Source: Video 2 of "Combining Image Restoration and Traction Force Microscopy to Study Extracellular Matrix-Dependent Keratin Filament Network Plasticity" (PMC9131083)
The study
The authors grow immortalized human HaCaT B10 keratinocytes on small printed patches of defined shape, coated with one of two extracellular matrix proteins, fibronectin or laminin-332. They combine live imaging of the keratin network, machine learning-based image restoration and traction force measurements to study how keratin filaments relate to the cells' surroundings.

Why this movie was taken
It is part of the basic comparison of cell behaviour on the two coatings, without wounding or drugs. The cells make human keratin 5 tagged with EYFP, shown here in grey, so brightness reports keratin. Small groups of cells are confined on circular patches (47 µm diameter according to the methods), filmed from 24 h after seeding. Left panel: fibronectin; right panel: laminin-332. One frame every 3 min for 60 min; the printed clock runs from 00:00:00 to 01:00:00 (h:min:s). Scale bar 10 µm.

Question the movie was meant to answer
How, if at all, do the confined cells move over one hour on each coating, and does the movement differ between the two?

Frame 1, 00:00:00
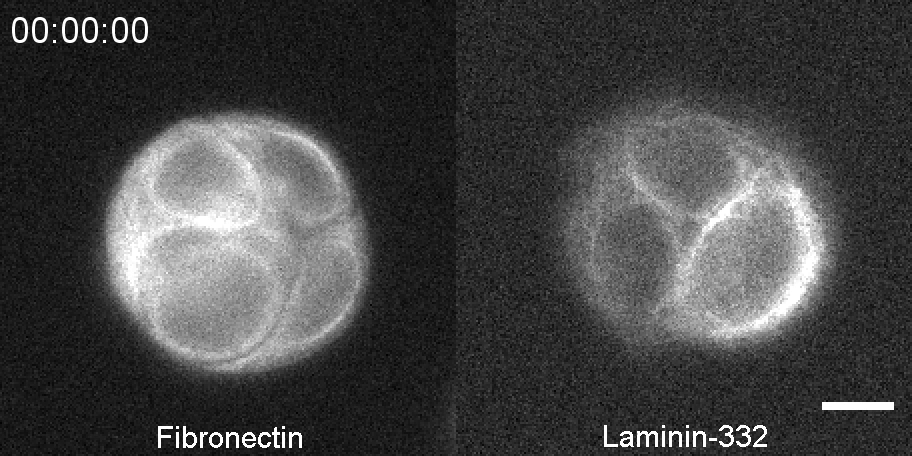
Each patch holds a tiny epithelium: HaCaT keratinocytes packed edge to edge, unable to spread beyond their matrix island. Inside each cell, keratin 5 pairs with a type I keratin, typically keratin 14, to form a filament network around the nucleus. In keratinocytes generally, this network links to neighbours through desmosomes and to laminin-332 through α6β4 integrin in hemidesmosomes, while fibronectin is gripped mainly by β1 integrins in actin-linked focal adhesions. Actomyosin drives migration, and keratin is carried along and stiffens the cell. Cells confined to a disc cannot leave, so any migration must become shuffling or collective rotation, and the experiment asks whether the matrix decides which.

At 24 h both groups have already rounded into compact, disc-shaped clusters. On fibronectin, about four keratin-poor ovals, probably nuclei, are each enclosed by keratin, with dense filaments between them and along the cluster's rim. On laminin-332, three such ovals are visible, and the cell around one carries much more keratin signal, concentrated at the outer edge and along the border with its neighbours. That probably reflects uneven EYFP-keratin expression rather than matrix, but it makes this cell a natural landmark. One still frame cannot show whether either group is moving.

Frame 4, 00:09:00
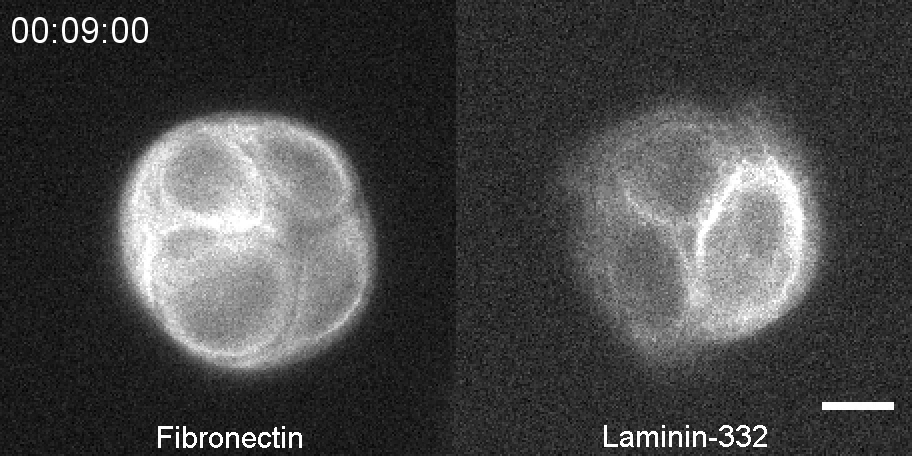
The laminin-332 group has begun to turn as a unit, counterclockwise as viewed, while the fibronectin group has barely rearranged. On laminin-332, the keratin-rich landmark cell shifts its dense outer filament band toward its upper end, and its border with its neighbours swings steeper, by roughly 15-20° in 9 min. The other two cells follow the same sense, one sliding down the left side and the other shifting left across the top. The turn builds through successive frames and the three cells keep their order, so this looks like collective rotation rather than neighbour exchange.

Each keratin cage deforms but stays continuous, as expected if it is carried along by actomyosin-driven crawling, with cell-cell junctions probably coordinating the cells. Laminin-332 also binds α3β1 integrin, which can support migration, but this movie does not show which receptor acts.

On fibronectin, the four cells keep their arrangement. The cluster shifts sideways by only about 1 µm, from slight reshaping or stage drift.

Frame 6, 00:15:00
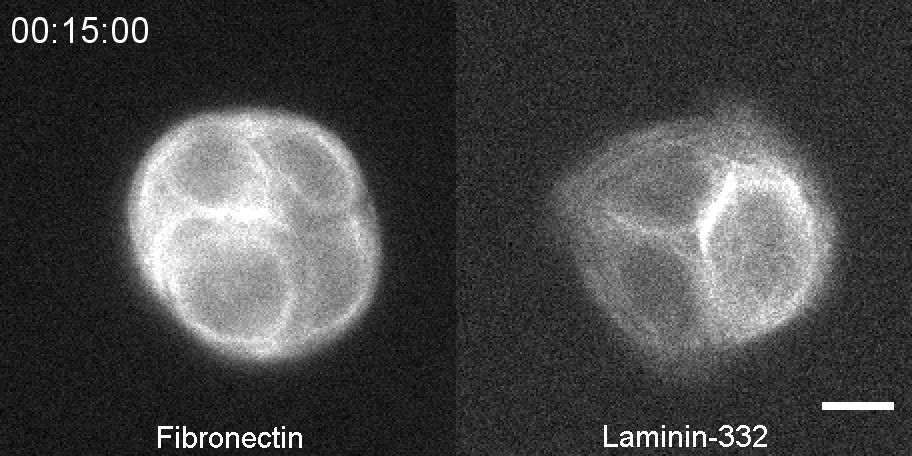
The laminin-332 trio keeps rotating counterclockwise at a similar or slightly faster pace: the border between its two keratin-poorer cells swings roughly 15° in 6 min, again without neighbour exchange. The cells deform as they turn. The upper cell stretches toward the left, drawing its filaments into a taper, while the keratin-rich cell rounds and straightens from its tilt rather than climbing much, so this is not rigid turning.

Each cell now carries a faint, keratin-poor lobe on the side facing its travel, giving a pinwheel outline whose three points could already be made out at 9 min. These are probably actin-driven lamellae, with the dense keratin cage towed behind, though without an actin label this remains inference. The lobes stay at nearly the same places on the rim while the cells turn about 12°, so the cell bodies may be catching up with edges extended earlier. Such head-to-tail polarity would let confined cells crawl persistently in a circle.

The fibronectin group keeps its internal borders and their orientation. The whole cluster shifts about 1–1.5 µm together, which drift could explain, so there is still no convincing rotation.

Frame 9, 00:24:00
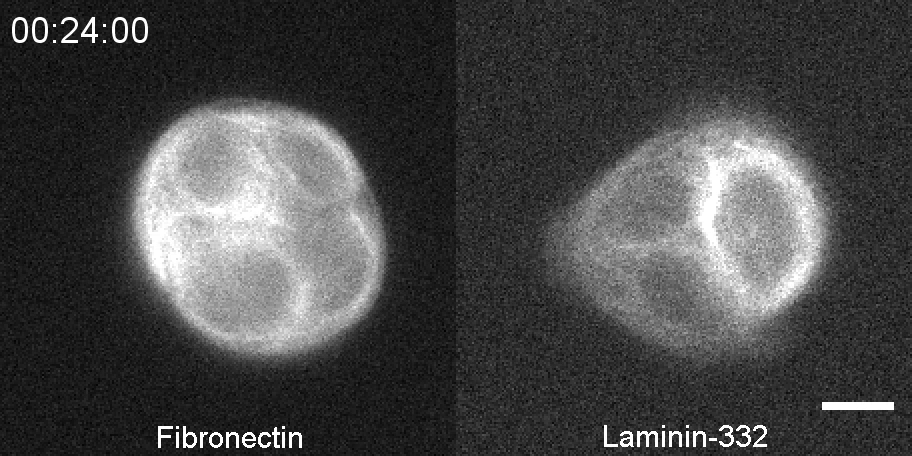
The laminin-332 trio is still rotating counterclockwise at a roughly steady pace: the border between the two keratin-poorer cells swings about another 20-25° in 9 min, from slanted to nearly horizontal. The lower cell slides under the keratin-rich landmark cell, which now climbs about 2 µm, and the faint left and lower lobes advance the same way. Because the lobes keep their places ahead of their cells, the idea of persistent, head-to-tail crawling gains support.

The landmark cell's keratin cage narrows and tapers at its trailing end, while its border with its neighbours bends sharply where all three cells meet. That kink probably reflects neighbours pulling on a shared junction. Keratin brightens along the lower part of this border, from filament bundling or from a change in cell height or focus.

The fibronectin group keeps its four-cell arrangement. Its inner keratin bands blur and reshape slightly, with a shift of only about 1 µm and no sustained turn.

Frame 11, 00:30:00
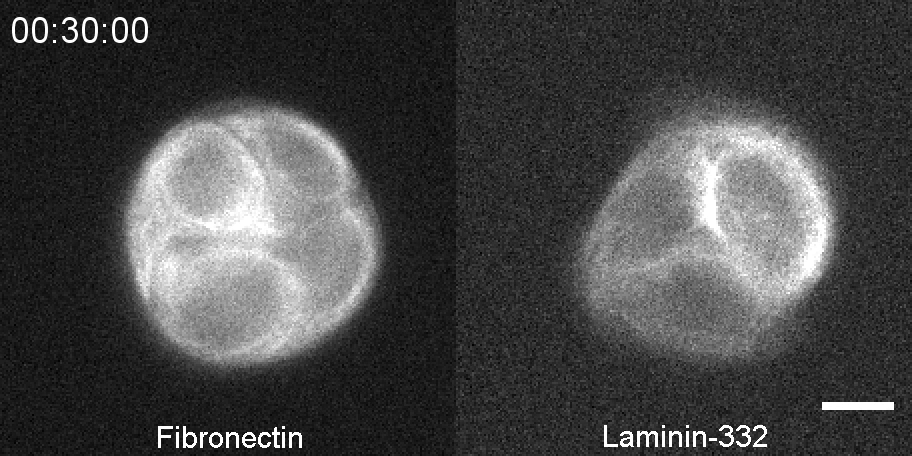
The laminin-332 trio turns counterclockwise at its fastest pace so far, about 16° in 6 min, and the border between its two keratin-poorer cells swings with it. The lower cell slides about 3-4 µm beneath the landmark cell, which again climbs. The drawn-out tip on the left holds for 3 min; the farthest point of the outline then lies about 20° further counterclockwise, at the lower left, reaching only about 1 µm less from the cluster centre, while the upper-left flank flattens. Either the protrusion is carried round with the cells, or it retracts on the left as the edge beside it extends. Both fit a leading edge that travels with the rotation, probably through actin-driven protrusion balanced by actomyosin contraction. The landmark cell's cage rounds up, and its brightest keratin stays along the upper part of the shared border.

The fibronectin group is no longer quite still. The two left-hand cells move down, the lower one by about 3 µm, while the upper-right cell holds and the right-hand cell rises slightly. Whole-cluster drift cannot explain these opposing motions, but they amount to a counterclockwise turn of only about 2°, so this is local shear more than rotation. The left-hand cages look crisper with a keratin-poor gap between them, reflecting filament rearrangement or a focus change.

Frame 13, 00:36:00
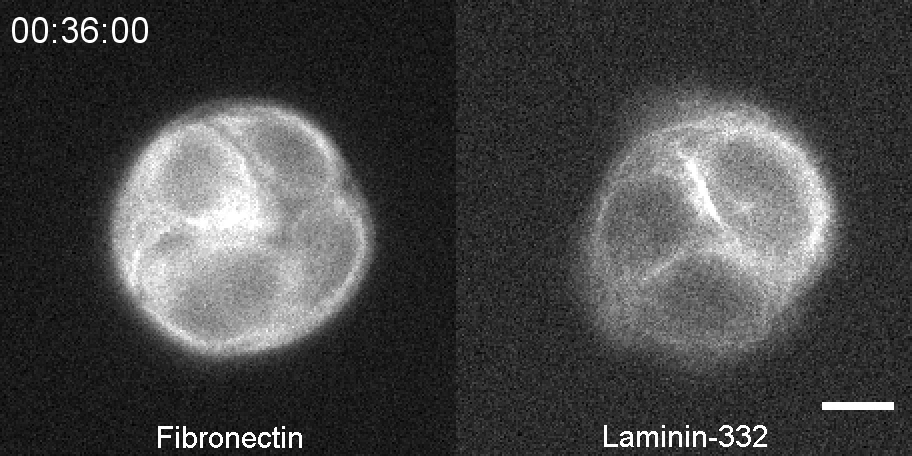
The laminin-332 trio keeps rotating counterclockwise with neighbours still in order, but more slowly: the group as a whole turns only about 9° in 6 min. The landmark cell's inner border swings much further, roughly 20-25°, as its upper end moves about 3 µm over the upper-left cell, which is displaced down the left side. The extra swing is deformation, the border straightening as the cells shift around their meeting point. Keratin-poor lobes now lie above the landmark cell and below the left-hand cell, each ahead of its dense keratin, so leading edges probably re-form as the cells circulate. Keratin along the landmark border changes from a bent band into a straighter, sharper streak. Stretching or bundling near a loaded junction would explain this, but a focus change could contribute.

The fibronectin group mainly shifts left by 1-2 µm, and its left-hand cells do not continue downward. The right-hand cells rise about 1 µm as the group shifts, leaving a counterclockwise turn of only a few degrees. Keratin brightens between the left-hand cells as the lower cage blurs, suggesting local rearrangement or a change in cell height or focus.

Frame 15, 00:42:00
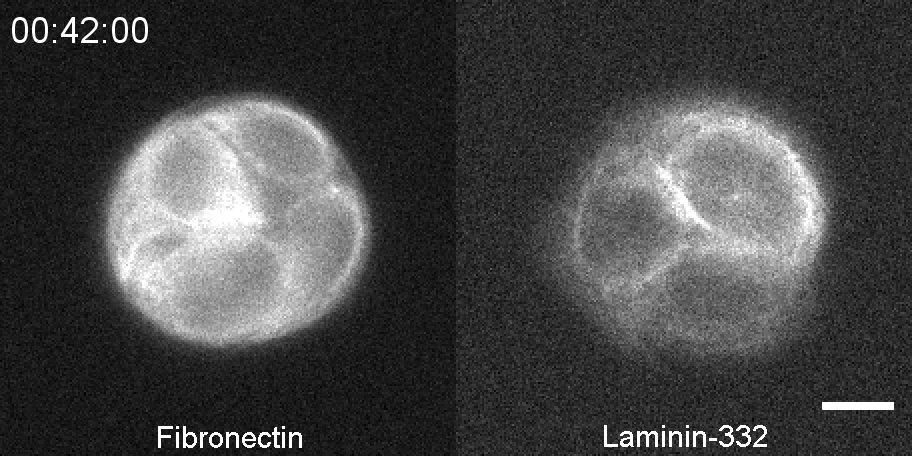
The laminin-332 trio continues counterclockwise, about 11-13° in 6 min, but its parts turn unevenly. The landmark cell's streaked border with the left-hand cell swings another 10-15°, and its lower border flattens from sloping to nearly horizontal. The border between the two keratin-poorer cells hardly changes angle, while the left-hand cell moves about 2-3 µm outward and slightly down. The cells are therefore changing shape around their shared meeting point as they circulate, probably because crawling forces and junctional pulling are not balanced from cell to cell. The faint lobes above the landmark cell and at the lower left recede, while a new one extends about 2 µm from the left-hand cell's outer edge. This fits leading edges that extend and retract in turn. The bright keratin streak persists through both steps as it turns, so a brief focus change alone is an unlikely explanation for it.

The fibronectin group now turns too, slowly: its right-hand and upper-right cells each climb 1-1.5 µm, the upper-right cell also moves left, and the upper-left cell moves left by about 1 µm. Together these make a counterclockwise turn of about 5-7°, with all four neighbours in place, although the group also shifts about 1 µm as a whole. A keratin-poor gap stands out where the upper-left, upper-right and right-hand cells meet, suggesting that their filament cages are being pulled apart there as the cells shear.

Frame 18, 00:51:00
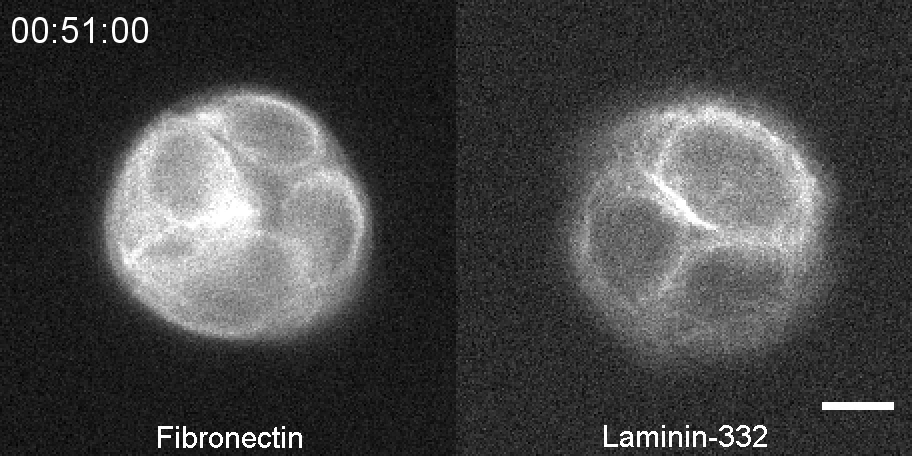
The laminin-332 trio keeps circulating counterclockwise, but more slowly, about 12-13° in 9 min, and the lag between its parts evens out. The border between the two keratin-poorer cells, almost fixed in the previous step, now swings about 20°, while the keratin streak on the landmark cell's border turns only about 10°. The left-hand cell travels about 2 µm down the side, while the landmark cell's lower border stays nearly horizontal and its cage flattens into a broader oval. The faint lobe on the left recedes and one extends again beneath the lower-left part of the cluster, so protrusion probably continues even though the turn has weakened. The streak persists through the slowdown, as expected for a stable filament bundle at the junction.

The fibronectin group turns further, at nearly the same slow pace as before. The upper-right cell moves about 2 µm up and leftward, the right-hand cell rises 1-2 µm, and the lower cell slides about 1 µm right, while the upper-left cell moves left by about 1 µm. These motions circle a common centre, so they are a collective counterclockwise turn, about 6-9° in 9 min, and not drift. Keratin between the left-hand cells sharpens into a continuous line, perhaps through tension or bundling. Confined cells on fibronectin can therefore rotate as a group, only later and more slowly than this laminin-332 group.

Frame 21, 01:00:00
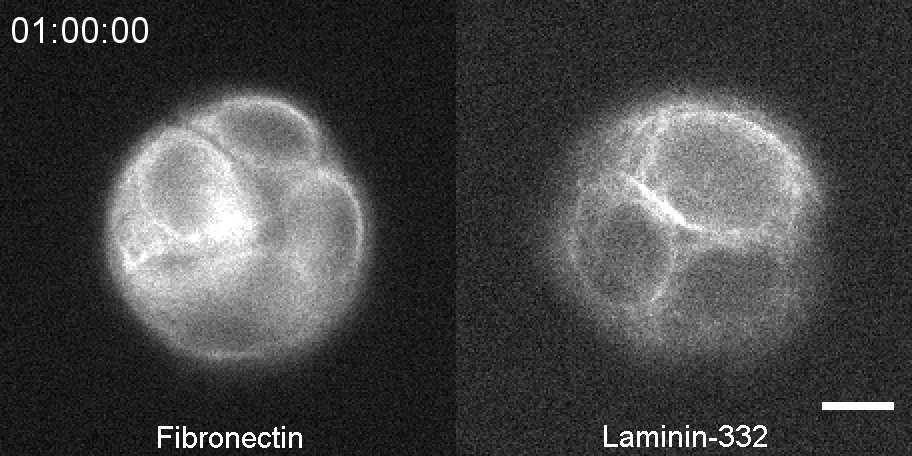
The laminin-332 trio's rotation fades: the group turns only about 8° in 9 min, its slowest pace of the hour. The landmark cell's keratin streak slides about 3 µm leftward with little change in angle, the left-hand cell settles slightly lower and the landmark cage broadens. The faint margin also widens at the far left and around the lower-right cell, so edges probably still protrude even as the turn weakens, and the cells are reshaped as much as carried round. From first frame to last, the group has turned about 100°, with neighbours keeping their order.

On fibronectin, the slow turn stops, at no more than 1-2°, and gives way to reshaping. The upper-left cell moves down 1-2 µm and the lower cell spreads downward 2-3 µm, its keratin-poor oval shifting toward the rim and its cage dimming, while the right-hand cells nearly hold position. Keratin-poor clefts remain clear around the upper-right cell. This is local spreading, perhaps from unequal contractility or a flattening of the lower cell, though a focus change could add to the dimming.

These two clusters thus suggest that laminin-332 favours faster and more sustained rotation, but they also differ in apparent cell number, so the matrix effect needs more patches.

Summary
Small groups of keratinocytes held on matrix islands can move only by circulating or reshaping. Crawling is probably actomyosin-driven and coordinated through cell-cell junctions, with the keratin network carried along and deformed without visibly breaking. On laminin-332, three cells turn counterclockwise from the start to 60 min without exchanging neighbours, about 100° in all. The keratin-rich cell passes from lower right to upper right, and the former top and left cells reach the left and lower right. The turn peaks at about 2.6° per min between 24 and 30 min and falls to about 0.9° per min in the last 9 min. Faint keratin-poor lobes ahead of the dense keratin, present by 9 min, recede and re-form. On fibronectin, four cells keep their arrangement and turn only a few degrees in the first half hour, with local shear at 30 min. They then rotate slowly counterclockwise, mainly between 33 and 51 min, and end with reshaping. End to end they advance about 20-30°. From about 36 min keratin-poor gaps open around the upper-right cell; without a membrane label these show cages drawing apart, not necessarily cells separating.

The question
Both groups move counterclockwise as viewed and keep their neighbours. The laminin-332 group makes just over a quarter turn in the hour, while the fibronectin group makes roughly a quarter of that, later and more slowly. The frames at 00:00, 00:30 and 01:00 show this best: the keratin-rich cell's climb on laminin-332 is plain, whereas the fibronectin turn emerges mainly from comparing 00:30 with 00:51. Elsewhere, purified laminin-332 coated on a surface strongly promotes keratinocyte migration, whereas the matrix cells deposit suppresses it (PMC3341393), so faster movement on a laminin coating is plausible. The movie clearly describes these two clusters, but answers only partly whether matrix causes the difference. There is one patch per coating, and apparent cell number and keratin signal also differ. Many patches with matched cell numbers are needed.

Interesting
First, on laminin-332, the keratin-rich cell's inner border carries dense keratin throughout. It starts nearly straight, kinks at the meeting point of the three cells between about 15 and 30 min, and by 36 min has straightened into a sharp streak that lasts to 60 min. It may be a load-bearing bundle anchored at desmosomes. Persistence is clear and tension is a guess, because elsewhere the desmosomal linker desmoplakin carries little tension under most conditions (PMC6290003). Desmoplakin labelling and laser cutting with recoil measurement would test it.

Second, on fibronectin, the bright keratin near the cluster centre is there at the start, spreads during the first 20 min and is most intense from about 36 min onward, while the lower cell's cage loses definition. The cells may be pulling filaments toward a shared junction, or changing height. The brightening is clear, although display saturation hides its true size, and its cause is not; three-dimensional stacks with an actin or membrane marker, and myosin inhibition, would separate these.

Third, both groups turn in the same sense. Intrinsic chirality exists in some epithelial cells, such as isolated Caco-2 (PMC12387757), but small T84 clusters rotate either way equally often (PMC9943890), and the actin of single keratinocytes on round islands did not break symmetry (PMC6432717). Two clusters make coincidence likely and my confidence is low. Scoring direction across many patches, then perturbing actin regulators such as formins, would test it.

